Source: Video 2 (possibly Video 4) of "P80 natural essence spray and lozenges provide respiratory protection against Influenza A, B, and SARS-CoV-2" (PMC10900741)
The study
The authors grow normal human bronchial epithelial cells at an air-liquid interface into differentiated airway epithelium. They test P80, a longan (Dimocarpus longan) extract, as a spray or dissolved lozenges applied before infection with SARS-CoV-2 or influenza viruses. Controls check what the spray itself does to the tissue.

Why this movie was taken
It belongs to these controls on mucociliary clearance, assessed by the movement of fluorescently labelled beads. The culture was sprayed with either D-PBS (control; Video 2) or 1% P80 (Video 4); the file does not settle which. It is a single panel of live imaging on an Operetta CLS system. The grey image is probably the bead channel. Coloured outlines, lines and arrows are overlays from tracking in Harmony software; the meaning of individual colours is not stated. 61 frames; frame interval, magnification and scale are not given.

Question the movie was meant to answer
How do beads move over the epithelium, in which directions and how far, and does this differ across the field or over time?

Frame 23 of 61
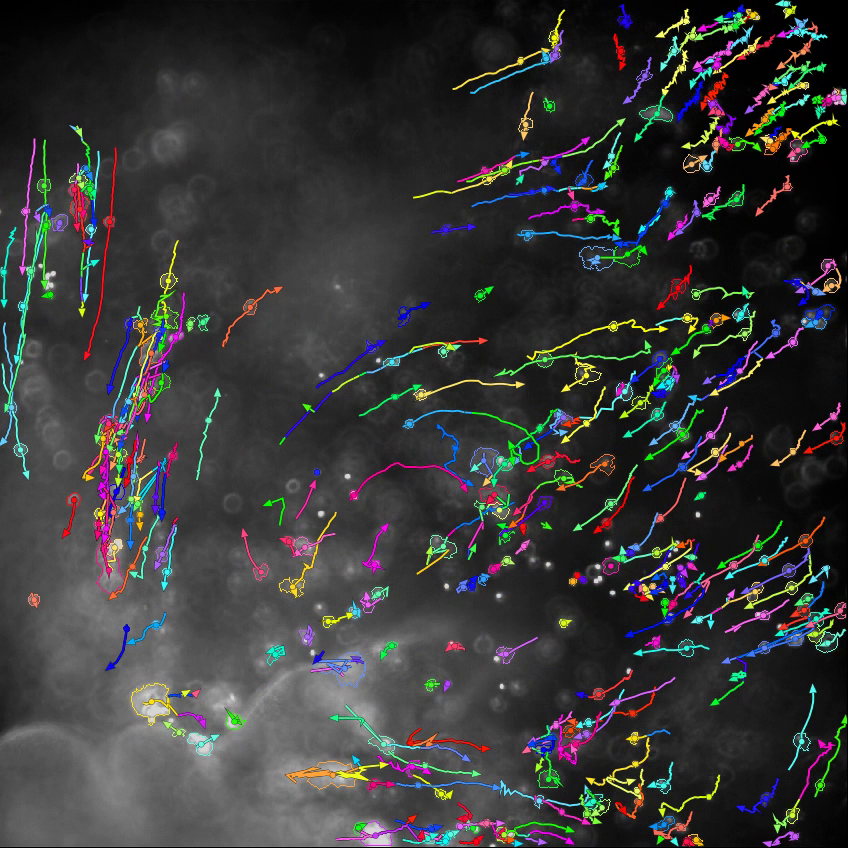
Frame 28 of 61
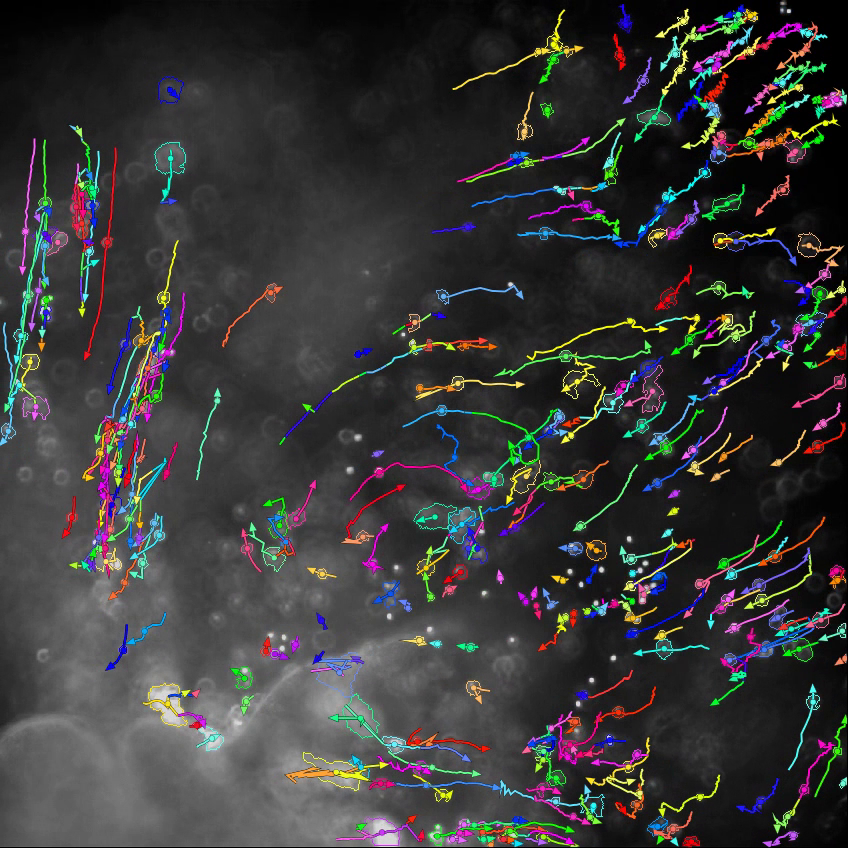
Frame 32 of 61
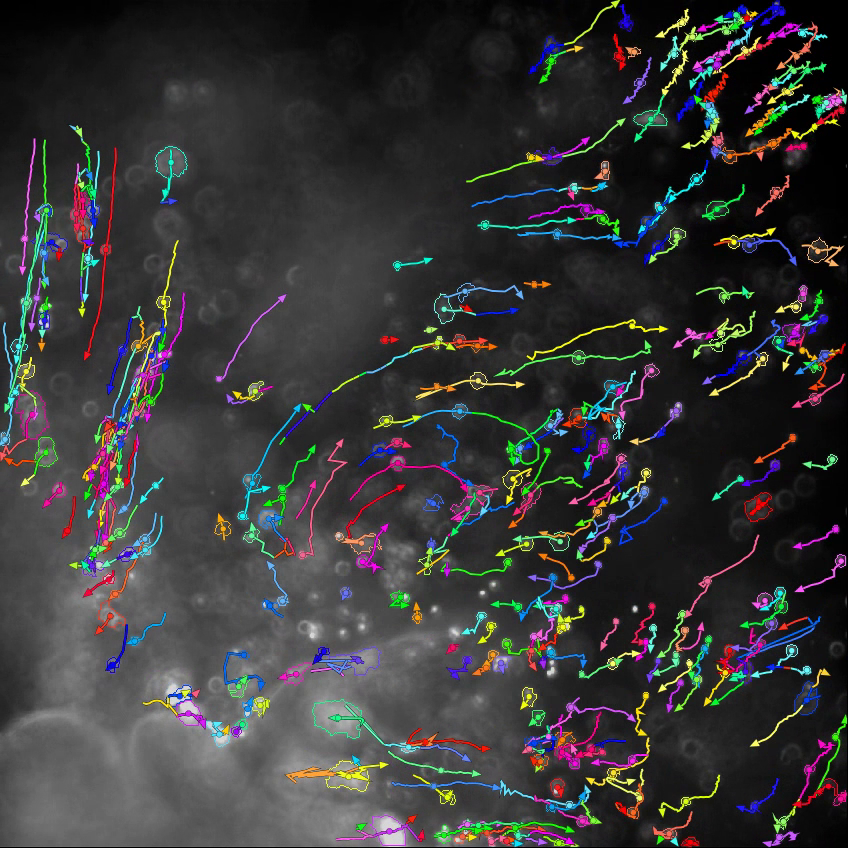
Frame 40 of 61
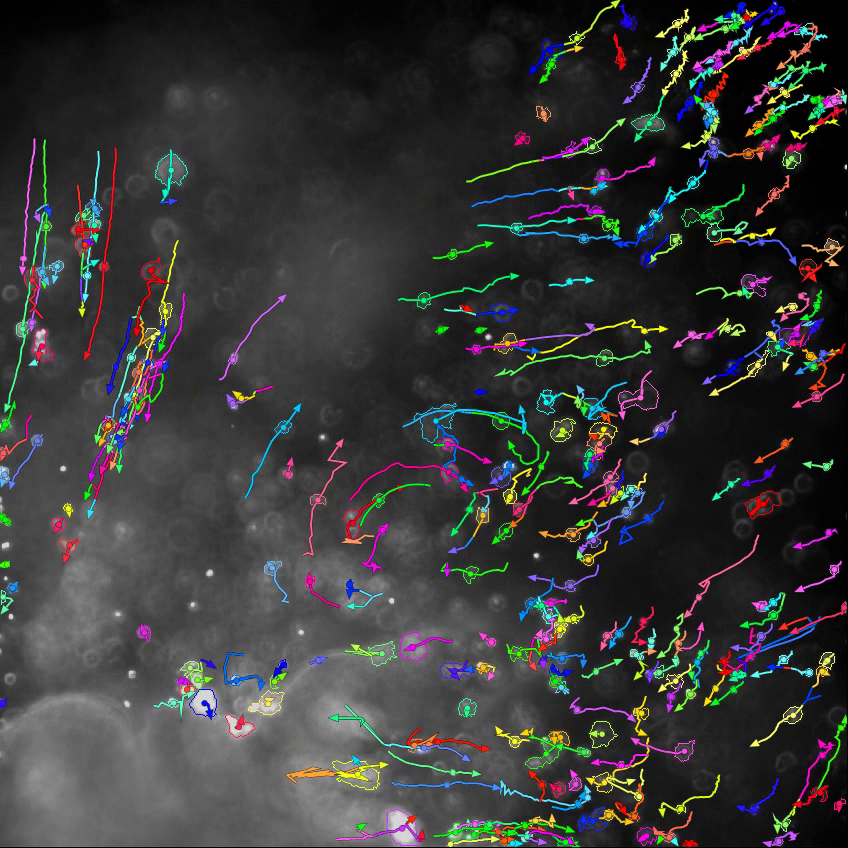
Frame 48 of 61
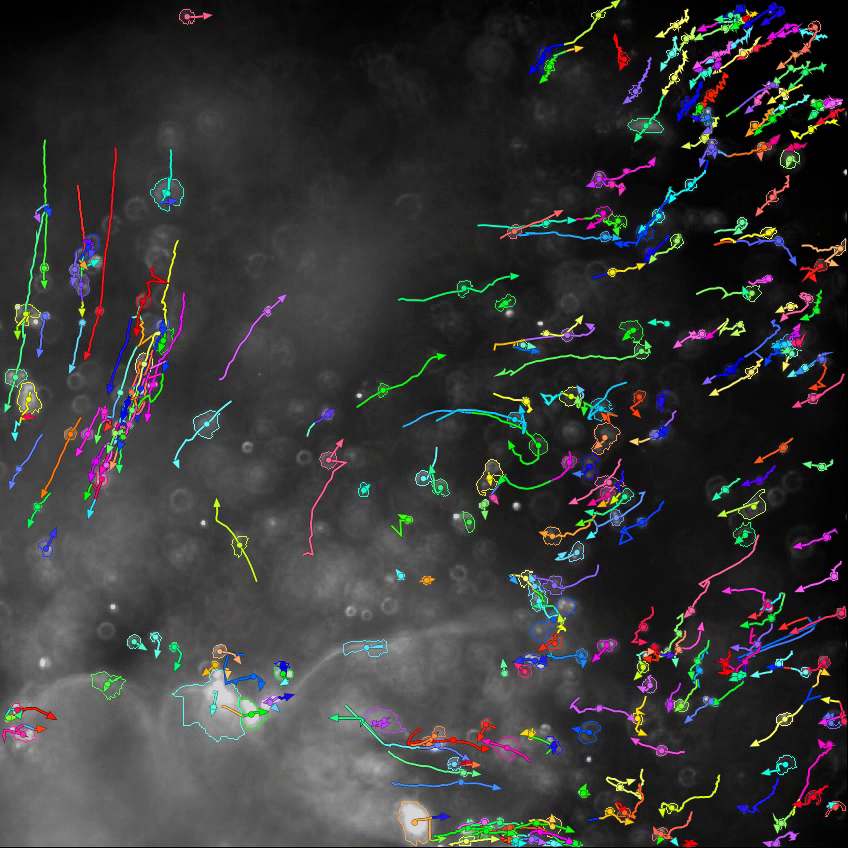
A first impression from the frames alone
Transport comes in abrupt surges that keep their direction. Seen: beads that only creep up to frame 17 run several-fold faster by frame 23 along the same course. They peak near frames 29-31, fall back to a slow drift within about two frames of frame 32, and a smaller surge follows in frames 49-59. Loose cells in the companion view travel and stop with the beads. Established: multiciliated cells usually keep a fixed beat polarity, so direction can persist while speed varies, and mucus is a yield-stress gel. Inference: a mucus sheet may stick to the tissue, yield, slide and catch again, giving intermittent clearance under roughly steady beating. A burst of faster beating (for example after a calcium or ATP signal) or a pulse in the overlying fluid could look the same. A single averaged bead speed would hide this behaviour.

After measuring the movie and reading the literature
Beads surge toward tissue, then stop together
In one lab-grown human airway culture, 35 of 37 tracked tracer beads in one part of the view went from creeping to moving at least five times faster in a shared direction, then stopped within about two frames close to a fold of tissue, while 0 of 23 beads in a separate stream on the left sped up.

What cannot be known comes first. Cilia, mucus and beat rate were not recorded and no frame interval is given, so the cause of the surge is untested. What follows is one culture, one clear event and one weaker event.

The surge itself is real. The companion movie shows the same field, frame for frame, without tracking overlays. Of beads followed throughout, 18 of 19 in the lower right, 11 of 11 mid right and 6 of 7 in the next band rose at least fivefold; only 3 of 32 in the upper right, 0 of 23 on the left and 0 of 9 just below did so. Lower-right beads went from about 1.5 to about 25 pixels per frame by frames 31-32 and were near 2 at frame 34. All 30 surging beads that could be followed afterwards dropped to a quarter of their speed or less. The heading was only broadly kept, swinging 20-40 degrees. In the D-PBS field no bead of 456 exceeded 10 pixels per frame over three steps, against 66 of 365 here.

Timing slips and stage drift are excluded by the left beads, the steady fold and a fixed mark. Real jolts occur in both fields but last two frames.

The beads behave like things embedded in one raft: 26 moved 89 pixels with their spacing largely preserved. Speed rises toward the tip of a tissue fold, and in close-up the cluster reaches that tip as everything stops. Loose cells later travel to the same fold. A raft pulled in and held by the fold is the best account, at about even odds. Against its simplest form, the motion does not point steadily at the tip, tip beads keep moving at 0.6-4.4 pixels per frame, and the stop does not visibly begin at the tip. The reader's stick-and-slide idea and a burst of beating both remain possible. The later surge is broader and could be a fluid pulse.

The paper reports only average particle speed; its plot could not be displayed and Fig. 1 shows no bead transport. Tracker overlay covered 61% of lower-right beads at frame 31, against about 100% before, so averages may under-weight such events; that is inferred. Intermittent mucus transport is known in pig trachea (PMC5596833). What is left as new is a single local example beside a fold in human culture.

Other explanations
1. Stick-slip: a sheet stuck to underlying tissue yields, slides and catches (about 20%). For: coherent raft, near-rest before and after, all distances stop together. Against: acceleration is graded over about 12 frames and increases toward the fold; no sticking site is seen.

2. Burst of faster ciliary beating, for example a calcium or ATP signal (about 12%). For: gradual rise; convergence point not fixed. Against: 0 of 9 beads just below the raft and 0 of 23 left beads speed up. Frame-difference energy at the fold does rise at 28-32, which would fit, but passing beads raise it too. Not testable here.

3. Fluid pulse or plate jolt (about 12% first surge, about 25% second). For the second: wider spread, and a small common displacement at frame 51. Against the first: real jolts here and in D-PBS last two frames, whereas the surge is one-way, 14 frames and regional.

4. Irregular timing, stage drift or tracking overlay (about 2% together). Excluded by non-jumping beads, steady fold drift, the fixed mark, and measurement without overlay.

The remainder is causes not listed.

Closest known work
Nearest: PMC5596833 (opened, passages). Mucus bundles on piglet trachea move "with varying speed and intermittently", with transient MUC5AC anchoring proposed. Same: intermittent mucus transport. Left as new: one described example of a coherent bead raft in a human culture that surges toward a tissue fold and stops beside it, and loss of tracker overlay at the peak.

PMC8620232 (opened, passages): threads gather particles; bundles move intermittently by attachment and detachment. Differs: pig explants, no fold.
PMC9060506 (opened, passages): cilia pull and stretch strands; CF particles recoil backward. Differs: here forward surge and stop, no recoil shown.
PMC13345036 (opened, passages): large particles wait until a strand captures them. Differs: single large particles, pig trachea.
PMC10661087 (not opened; search result only): strands stick to threads and reorient.

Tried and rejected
Single fixed point of pull: came out against. Firm pinning of tip beads: only partly true, 8 of 16 at or below 1.9 px/frame. Arrest spreading from the tip: not resolved, all distances slow together. Coupling of the left tissue or left beads to the surge: r=-0.20 and -0.21, with 47-60% of circular shifts as extreme. Elastic recoil at frame 34: about 1 px, with comparable jitter elsewhere. Frame-difference energy as a beating proxy: confounded by passing beads and cells. Affine fits at frames 31-32: residual 2.4-3.2 px and positive y-strain, not narrowing. Bead detection in the overlaid movie: overlays contaminate it.

